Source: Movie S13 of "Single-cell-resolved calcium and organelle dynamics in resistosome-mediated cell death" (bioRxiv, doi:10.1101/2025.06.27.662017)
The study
The authors use a copper-inducible system in Nicotiana benthamiana leaves to switch on the pathogen effector AVRblb2. The sensor receptor Rpi-blb2 detects it and activates the helper immune receptor NRC4, which triggers hypersensitive cell death. They film what happens inside single living leaf cells.

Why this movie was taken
It is part of the cytoskeleton series and shows microtubules together with NRC4. Leaves transiently express Rpi-blb2, inducible AVRblb2, the copper-responsive activator CUP2-p65, mOrange2-MAP4 (microtubule marker) and NRC4-GFP; copper was given two days after infiltration (conditions taken from the matching figure; the plant genotype is not stated for this movie). Confocal imaging, focused at the cell periphery. Left panel: mOrange2-MAP4, magenta. Middle: NRC4-GFP, yellow, with plastids, cyan. Right: merge. The printed clock (h:min:s) runs from -00:04:43 to 00:12:13, about 13 s per frame if evenly spaced; zero is probably a reference point the authors set on the NRC4-GFP signal, not copper addition. Scale bar 20 µm.

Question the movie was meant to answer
How do the distributions of NRC4-GFP and of microtubules change over time, and is there any spatial relation between them?

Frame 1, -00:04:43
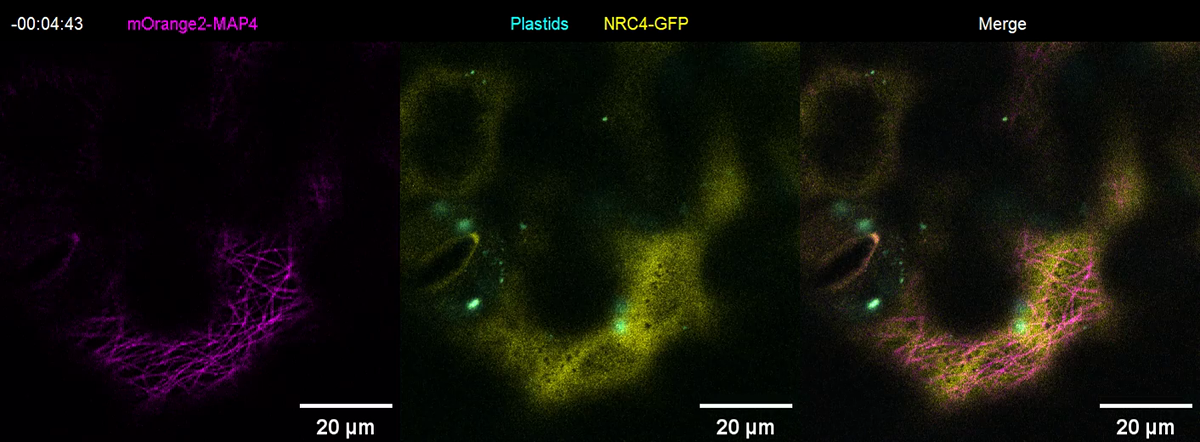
The cell in focus is a leaf epidermal pavement cell, optically grazed at its cortex, where the vacuole presses a thin layer of cytoplasm against the plasma membrane. Here tubulin polymers form the cortical array, which normally guides cellulose deposition and keeps remodelling as microtubules grow and shrink. NRC4 shares this layer. In other work, a constitutively active NRC4 forms a hexamer with calcium-channel activity, and sensor-activated NRC4 collects in plasma-membrane puncta and leads to cell death (PMC11540030). The experiment asks whether NRC4 redistributes along microtubules, and whether the array survives its activation.

For now the cell looks structurally intact and NRC4 shows no sign of assembly. MAP4 marks long, crossing microtubules, roughly aligned along the lower lobe and more mesh-like in the arm beside it, although MAP4 expression can itself bundle and stabilise them. NRC4-GFP is spread through the cortical cytoplasm without puncta, as expected for the resting pool. Small dark gaps in it are probably organelles that exclude the protein. The two markers overlap because they share a thin layer; NRC4 does not trace the filaments. A neighbouring stoma and scattered plastids lie nearby. AVRblb2 may already be accumulating, since copper was given at an unstated earlier time, but no response is visible yet.

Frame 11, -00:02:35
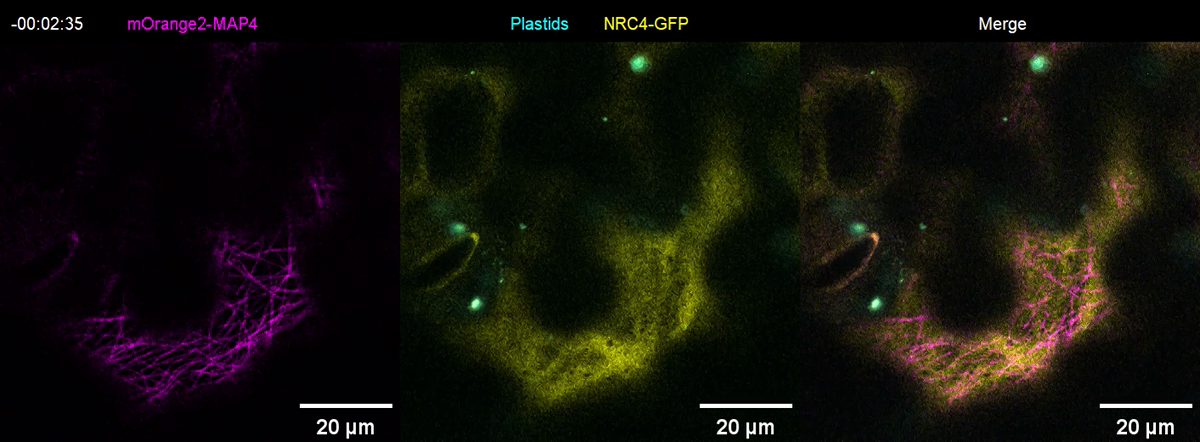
The cell is still streaming and keeping its cortex in order, so NRC4 activation has not visibly disrupted it. A pair of plastids probably travels along the lower lobe in stop-and-go fashion, creeping less than 3 µm until about -00:03:52, then covering about 12 µm in the next 26 s before leaving the focal plane. In plant epidermis such movement is typically driven by myosin on actin, which is unlabelled here.

MAP4-marked microtubules largely hold their layout as the plastids pass, consistent with a membrane-anchored array beneath moving cytoplasm. NRC4-GFP gathers into broad streaks that shift position within tens of seconds. The dark gaps line up along these streaks, supporting the idea that they are organelles. The streaks are therefore probably thicker cytoplasmic lanes carrying soluble NRC4, not protein assembling on microtubules, whose pattern they do not copy. By the end NRC4 looks more uneven, with fine dark streaks, but no stable puncta have formed; whether this marks early redistribution or just streaming remains open.

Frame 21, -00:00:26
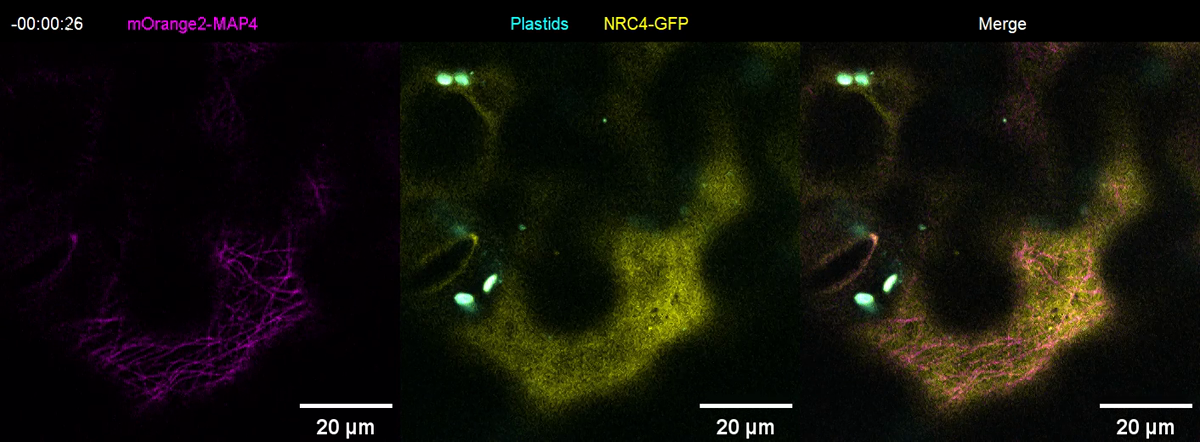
The cell's cytoplasm is coming to rest and its microtubules are starting to lose MAP4, the first clear signs of the response. NRC4-GFP lanes are sharpest around -00:01:56, then broaden and blend until NRC4 forms an almost even layer. This supports the earlier reading that the streaks were streaming cytoplasm rather than early NRC4 redistribution. From about -00:01:04 several organelle-sized gaps stay parked together in the arm instead of passing through. In other plant cells, raised cytosolic calcium inhibits myosin-driven streaming, so calcium influx is a plausible cause here, but neither calcium nor actin is labelled.

Near those gaps, a small NRC4-GFP spot appears around -00:00:52 and is still there at -00:00:26. It could be an early NRC4 assembly, but one spot cannot establish that, and no widespread puncta have formed.

MAP4-marked microtubules keep their main layout while the lanes disappear, but from about -00:00:39 they dim, losing roughly 30% of their signal by -00:00:26. NRC4 in the same layer, the adjacent cell's MAP4 and the stomatal rim barely change, so a focus shift is unlikely. The cell is therefore probably beginning MAP4 release or microtubule depolymerisation, before any NRC4 thread can be seen.

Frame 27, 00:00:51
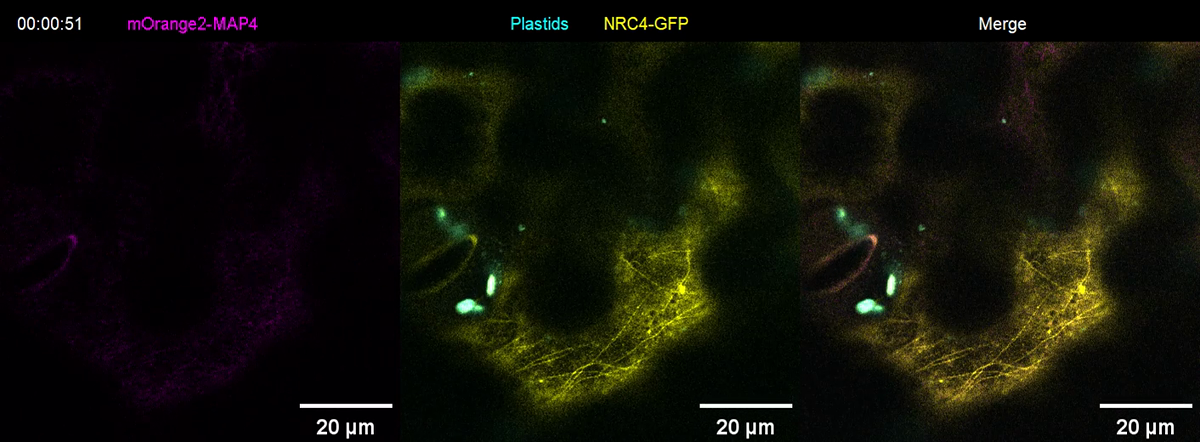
MAP4 leaves its filaments first, and NRC4 then appears on filaments along the same tracks. By -00:00:13 MAP4 on the tracks has already dropped to well under half, and by about 00:00:12 only a weak haze remains. Faint NRC4-GFP threads are first clear around -00:00:01 and sharpen through 00:00:51. NRC4 on the former tracks holds nearly steady while the layer between them loses about a quarter of its signal, suggesting that the soluble pool is draining while the tracks recruit or retain protein. Several threads follow former MAP4 tracks, including the crossing lines in the arm and bundles along the lower lobe. NRC4 therefore probably decorates surviving microtubules or their remnants, although no independent marker shows that they persist.

Sharp NRC4 threads and MAP4 filaments persisting in an adjacent cell argue against a focus change, and falling MAP4 rules out bleed-through as the source of the threads. The order makes it less likely that visible NRC4 binding pushes MAP4 off. Calcium or phosphorylation signalling might release MAP4, or expose sites that NRC4 then occupies, but too little NRC4 to see could still act earlier.

A few NRC4 spots also brighten, especially beside the stalled organelle gaps in the arm. They may be assemblies, but resistosome formation is not shown.

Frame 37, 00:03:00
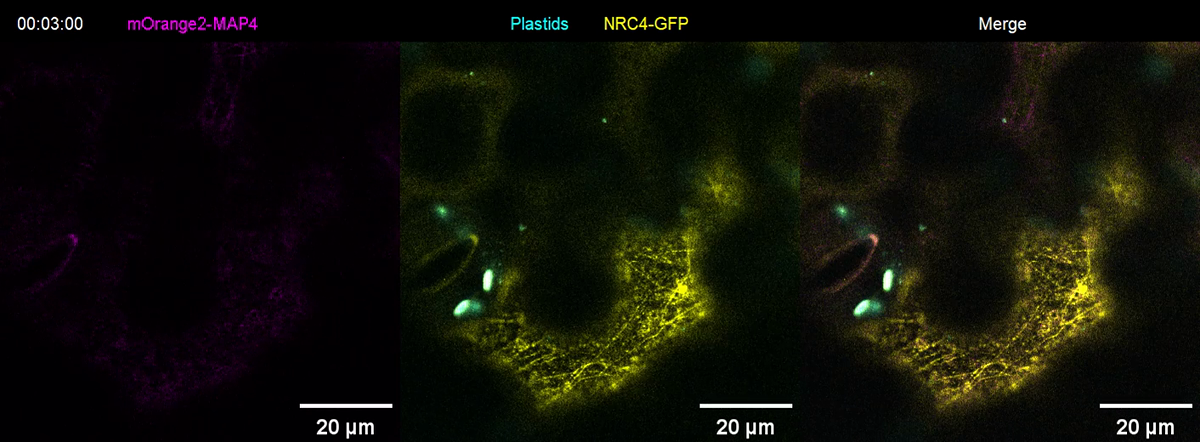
NRC4 is shifting from continuous threads toward a more granular, punctate pattern while still following the former microtubule tracks. Through about 00:02:34 the crossing threads in the arm and the looping bundles in the lower lobe keep nearly the same positions, so NRC4 is attached to something anchored rather than carried in streaming lanes. By 00:03:00 many threads look beaded and the long oblique one has dimmed, while small NRC4 spots multiply along and between them.

NRC4 may be clustering on filaments and then on the adjacent plasma membrane, or the underlying microtubules may be fragmenting; without a second microtubule marker, these look alike. The spots fit the membrane puncta reported for activated NRC4, but do not prove resistosomes.

MAP4 does not return to filaments here, whereas the adjacent cell keeps its array, so the release is sustained and cell-specific. Besides a mottled, probably cytosolic haze, MAP4 begins to outline small rims around the organelles that had stalled in the arm, and around a few other bodies by 00:03:00. Dark NRC4-free gaps also slowly multiply between the spots, so organelles remain arrested and the cortex is already starting to crowd.

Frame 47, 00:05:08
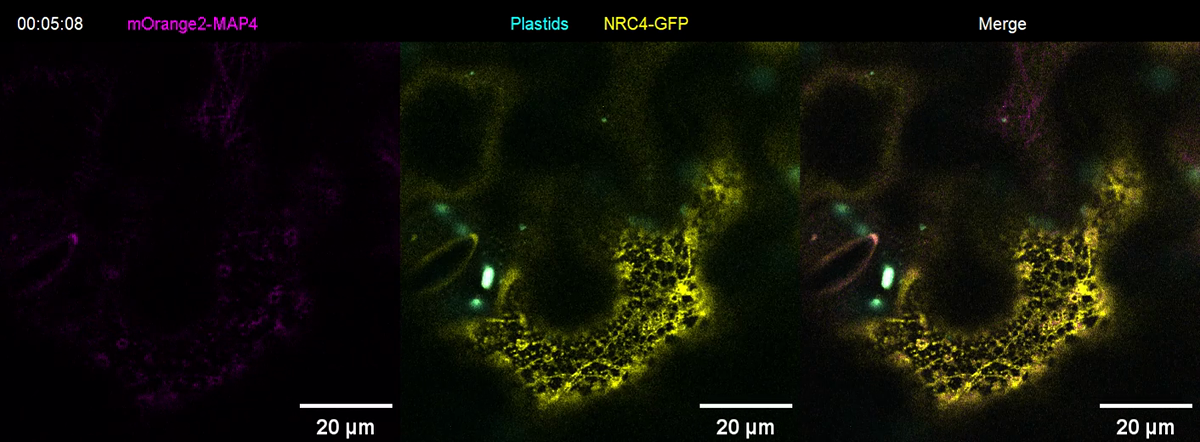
The cell's cortical cytoplasm is being divided into a mesh as rounded NRC4-free gaps crowd the thin layer. The gaps, mostly 1-2 µm across, enlarge and multiply steadily from about 12% of the cortex near 00:03:00 to nearly 30% by 00:05:08, when the arm and lower lobe resemble a honeycomb. Swollen endosomes or other organelles, or the vacuole pressing through a thinning cytoplasm, are plausible causes; organelles settling into the cortex could contribute. In another cell of this study with labelled mitochondria, comparable gaps lack the mitochondrial signal, so swollen mitochondria are less likely to be the main bodies. Without organelle markers here, their identity stays open.

MAP4 outlines more small rings, some with matching NRC4 rims, instead of filaments. Released MAP4 probably fills the thin cytosol around these bodies, although membrane binding is possible. The adjacent cell still keeps its array.

Most fine NRC4 threads break up or merge into the mesh, so NRC4 follows the former microtubule tracks less closely, but several bundles and a long oblique thread in the lower lobe persist. Bright nodes between gaps may be compressed cytoplasm, so they are not all NRC4 assemblies. The cell still retains NRC4-GFP, with no sign of gross rupture.

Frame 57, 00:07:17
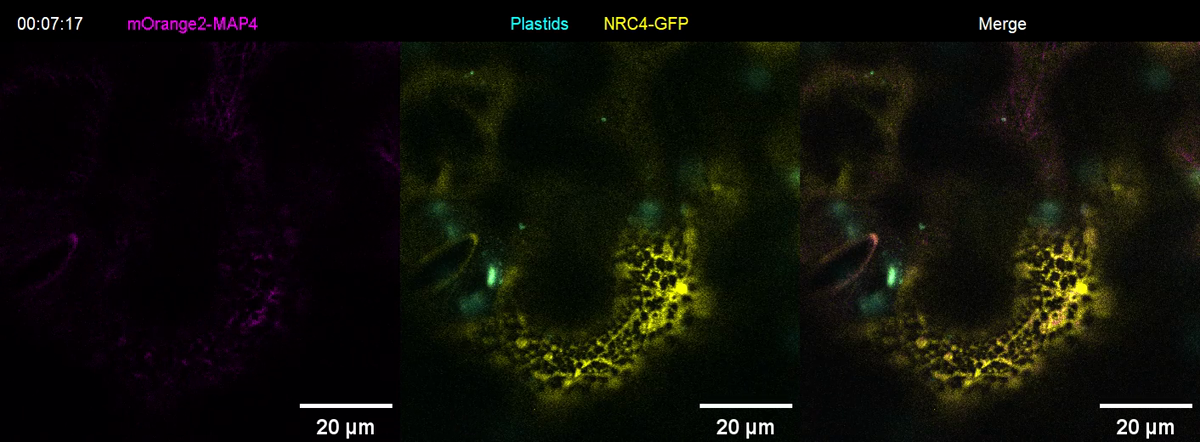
The cell's cortex has set into a nearly static, slowly coarsening mesh. From 00:05:08 to about 00:06:51 most NRC4-free gaps and nodes can be matched one to one, so the enclosed bodies are immobile and streaming has not resumed. Some gaps widen modestly, probably through swelling or fusion, and fewer NRC4 spots stand free between strands.

The lower-lobe bundle keeps its course, consistent with anchored NRC4, although squeezed cytoplasm could now contribute. NRC4 also concentrates in a bright node at the arm's outer bend, where MAP4 forms short curved pieces; elsewhere MAP4 rings fade. This overlap could be shared compressed cytoplasm, and MAP4 rebuilds no array. The adjacent cell still has filaments.

By 00:07:17 the mesh is dim or lost at the far arm and lobe margins. Plastids and another cell's outline change too, so tissue or focus movement is likely; local sinking from turgor loss is possible. This is not evidence of NRC4 leakage or rupture.

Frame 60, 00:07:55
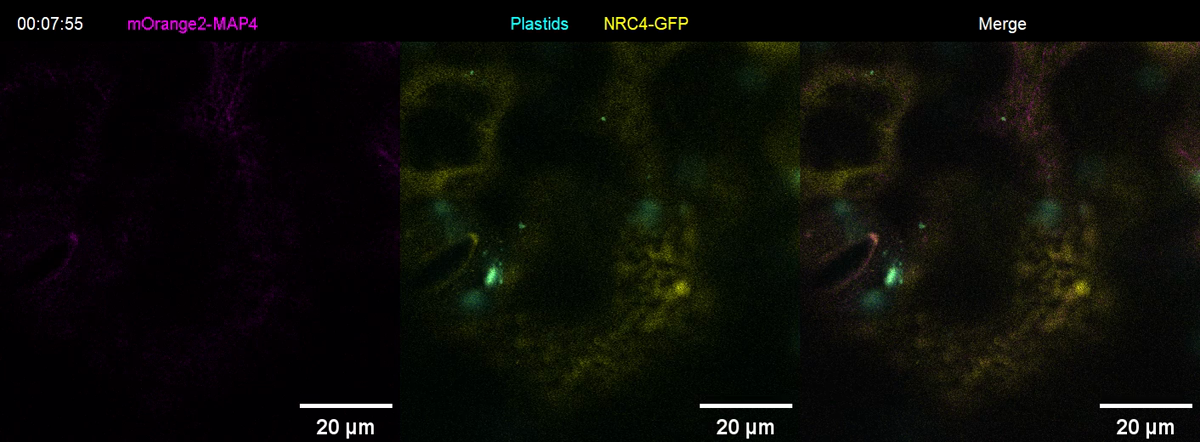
The reacting cell's cortex is probably dropping out of the focal plane rather than being dismantled. The NRC4 mesh softens and dims in place, first along the lower lobe by 00:07:42, then in the arm by 00:07:55. The arm's strands and outer-bend node blur without moving far or releasing fragments, and MAP4 pieces there fade too, as expected when a whole layer leaves focus.

Meanwhile, NRC4 outlines a more complete ring in a neighbouring cell, while the adjacent cell's MAP4 filaments stay visible, so the surfaces are not all changing alike. Uneven tissue movement could explain this. Turgor loss could also let the dying cell sink while neighbours expand, but cell height and turgor are not measured.

NRC4 leakage through a failing membrane could contribute to the dimming, yet simple leakage would not explain the blurring. Neither rupture nor disassembly of NRC4 clusters can be inferred here.

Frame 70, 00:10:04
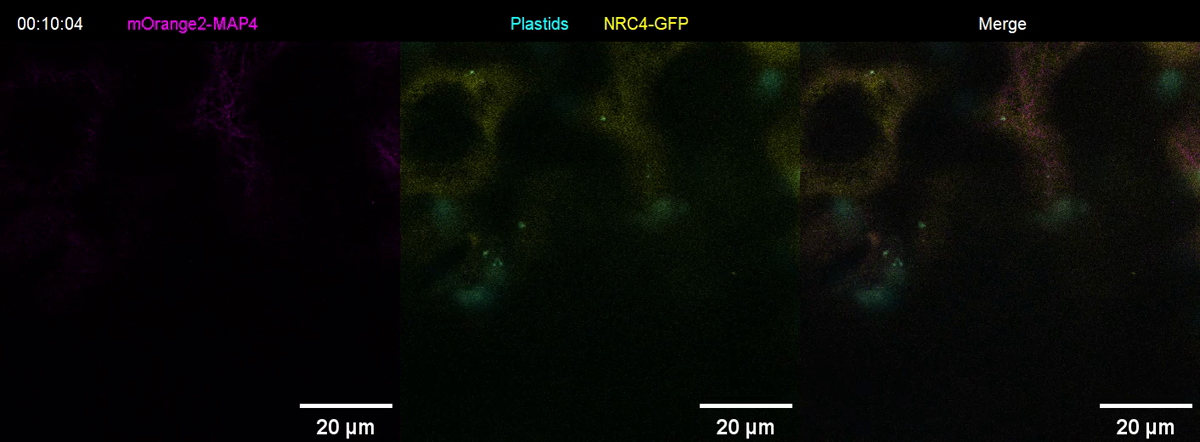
The reacting cell's cortex leaves view within about a minute, most likely because the cell surface is sinking out of focus, perhaps as it loses turgor. By 00:08:21 the NRC4 mesh has become a few blurred patches, the outer-bend node lasting longest as a diffuse glow, and by about 00:09:00 almost nothing remains. The nearby stomatal rim then fades, and plastids beside it blur, so local tissue moves too, not only this cell.

Neighbours keep their NRC4-GFP, and the adjacent cell's MAP4 filaments hold steady through 00:10:04, after coming gradually further into view since about 00:03:30. General bleaching or whole-field defocus therefore cannot explain the loss. Neighbours rising or expanding while the reacting cell sinks would fit turgor loss, although a tilting leaf surface could do the same.

Blurring before disappearance favours sinking, but true signal loss may be superimposed: membrane rupture would release NRC4, and vacuolar collapse could acidify the cytoplasm and quench GFP. No outward spill is visible. Death is plausible but unproven, and the final fate of NRC4 and the microtubules can no longer be read here.

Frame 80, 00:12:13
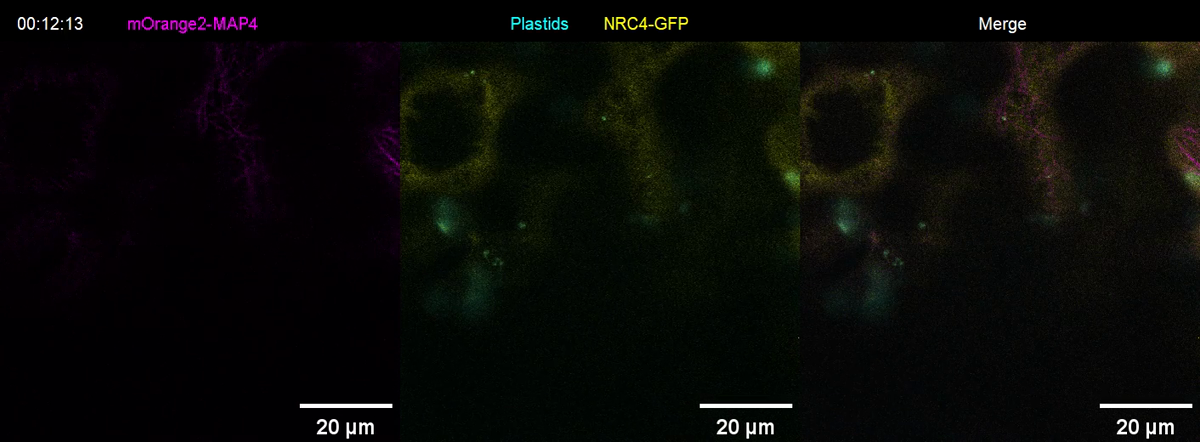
The reacting cell gives no further readout: neither NRC4-GFP nor MAP4 returns to its former cortex, so whatever removed that surface from view has not reversed within these two minutes. Its death remains likely but unshown.

The neighbours remain structured and serve as an internal comparison. The adjacent cell keeps MAP4 on filaments, which can be followed slightly further down by 00:12:13, while its NRC4 stays diffuse and mottled, without threads or a mesh. In the ring-shaped neighbour, the NRC4 layer shifts locally and its inner edge sharpens from about 00:11:34, probably reflecting cytoplasmic movement or continued settling of the tissue; plastids coming into focus favour some settling.

Across the movie, NRC4 therefore occupied former microtubule tracks only in the cell that lost MAP4, then became punctate and mesh-like. That supports a transient, cell-specific association with the tracks, but does not show that microtubules are needed for NRC4 assembly or death.

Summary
Leaf epidermal cells hold a cortical microtubule array beneath the plasma membrane, in the same thin cytoplasm as resting NRC4. Effector recognition by Rpi-blb2 is known to activate NRC4, and activated NRC4 is linked to calcium influx and death. Here, one pavement cell began with MAP4-marked filaments, diffuse NRC4 and streaming cytoplasm (-00:04:43 to about -00:01:56). Streaming lanes then faded, and organelle-sized gaps stayed parked from about -00:01:04. MAP4 began leaving its filaments near -00:00:39 and was mostly gone by zero. NRC4-GFP threads followed along several of the same tracks, first seen around -00:00:01 and clear by 00:00:51. By 00:03:00 the threads were beaded and NRC4 spots had multiplied. Rounded NRC4-free gaps grew steadily and NRC4 became a mesh, honeycomb-like by 00:05:08 and nearly static until about 00:07. The mesh then blurred (00:07:55) and was almost gone by 00:09:00, probably as the surface sank from focus. Neighbours kept NRC4-GFP, and the adjacent cell kept its MAP4 filaments, through 00:12:13. Death is likely but not shown.

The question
Partly answered. The sequence is clear: NRC4 goes from diffuse (-00:04:43, -00:00:26) to threads (00:00:51), to beads and spots (00:03:00), then to a mesh (00:05:08). MAP4 goes from filaments to haze, with small rings around stalled bodies from about 00:02 and more by 00:05:08. The spatial relation is sequential: NRC4 does not visibly trace filaments while MAP4 is bound, but several NRC4 threads follow former MAP4 tracks after MAP4 leaves. NRC4 therefore probably associates transiently with microtubules or their remnants. MAP4 is the only microtubule marker, so its loss cannot separate release from depolymerisation, and direct binding is not shown. This is one reacting cell, and its readout ends near 00:09:00. A second MAP4 cell of the study shows the same order, but with mainly spots and few threads, so extensive threads are not a fixed step. NRC4 filaments also form in a cell imaged without a MAP4 marker, so MAP4 expression is probably not required for them.

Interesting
1. MAP4 loss precedes visible NRC4 threads on the same tracks by tens of seconds. This favours an upstream signal, such as calcium or phosphorylation, over NRC4 pushing MAP4 off, although NRC4 too sparse to see could act earlier. Confidence is high for the order, low for the mechanism. Test with labelled tubulin, a calcium reporter, oryzalin, and channel-dead NRC4.

2. Rounded NRC4-free gaps enlarge until they fill about a third of the cortex, some ringed by MAP4, minutes before the cortex leaves view. In a cell of this study with labelled mitochondria, comparable gaps lack that label, so swollen endosomes, other organelles or vacuole pressing through thinned cytoplasm deserve attention. Confidence is high for the gaps, low for their identity. Test with endosome, ER and tonoplast markers and z-stacks.

3. Streaming lanes fade and organelles park before MAP4 falls and NRC4 threads form, suggesting that actomyosin arrest is an early step, perhaps triggered by calcium. Confidence is moderate for the order, low for the cause. Test with faster imaging of Lifeact, organelles and a calcium reporter, with calcium channel blockers and cells lacking the effector as controls.

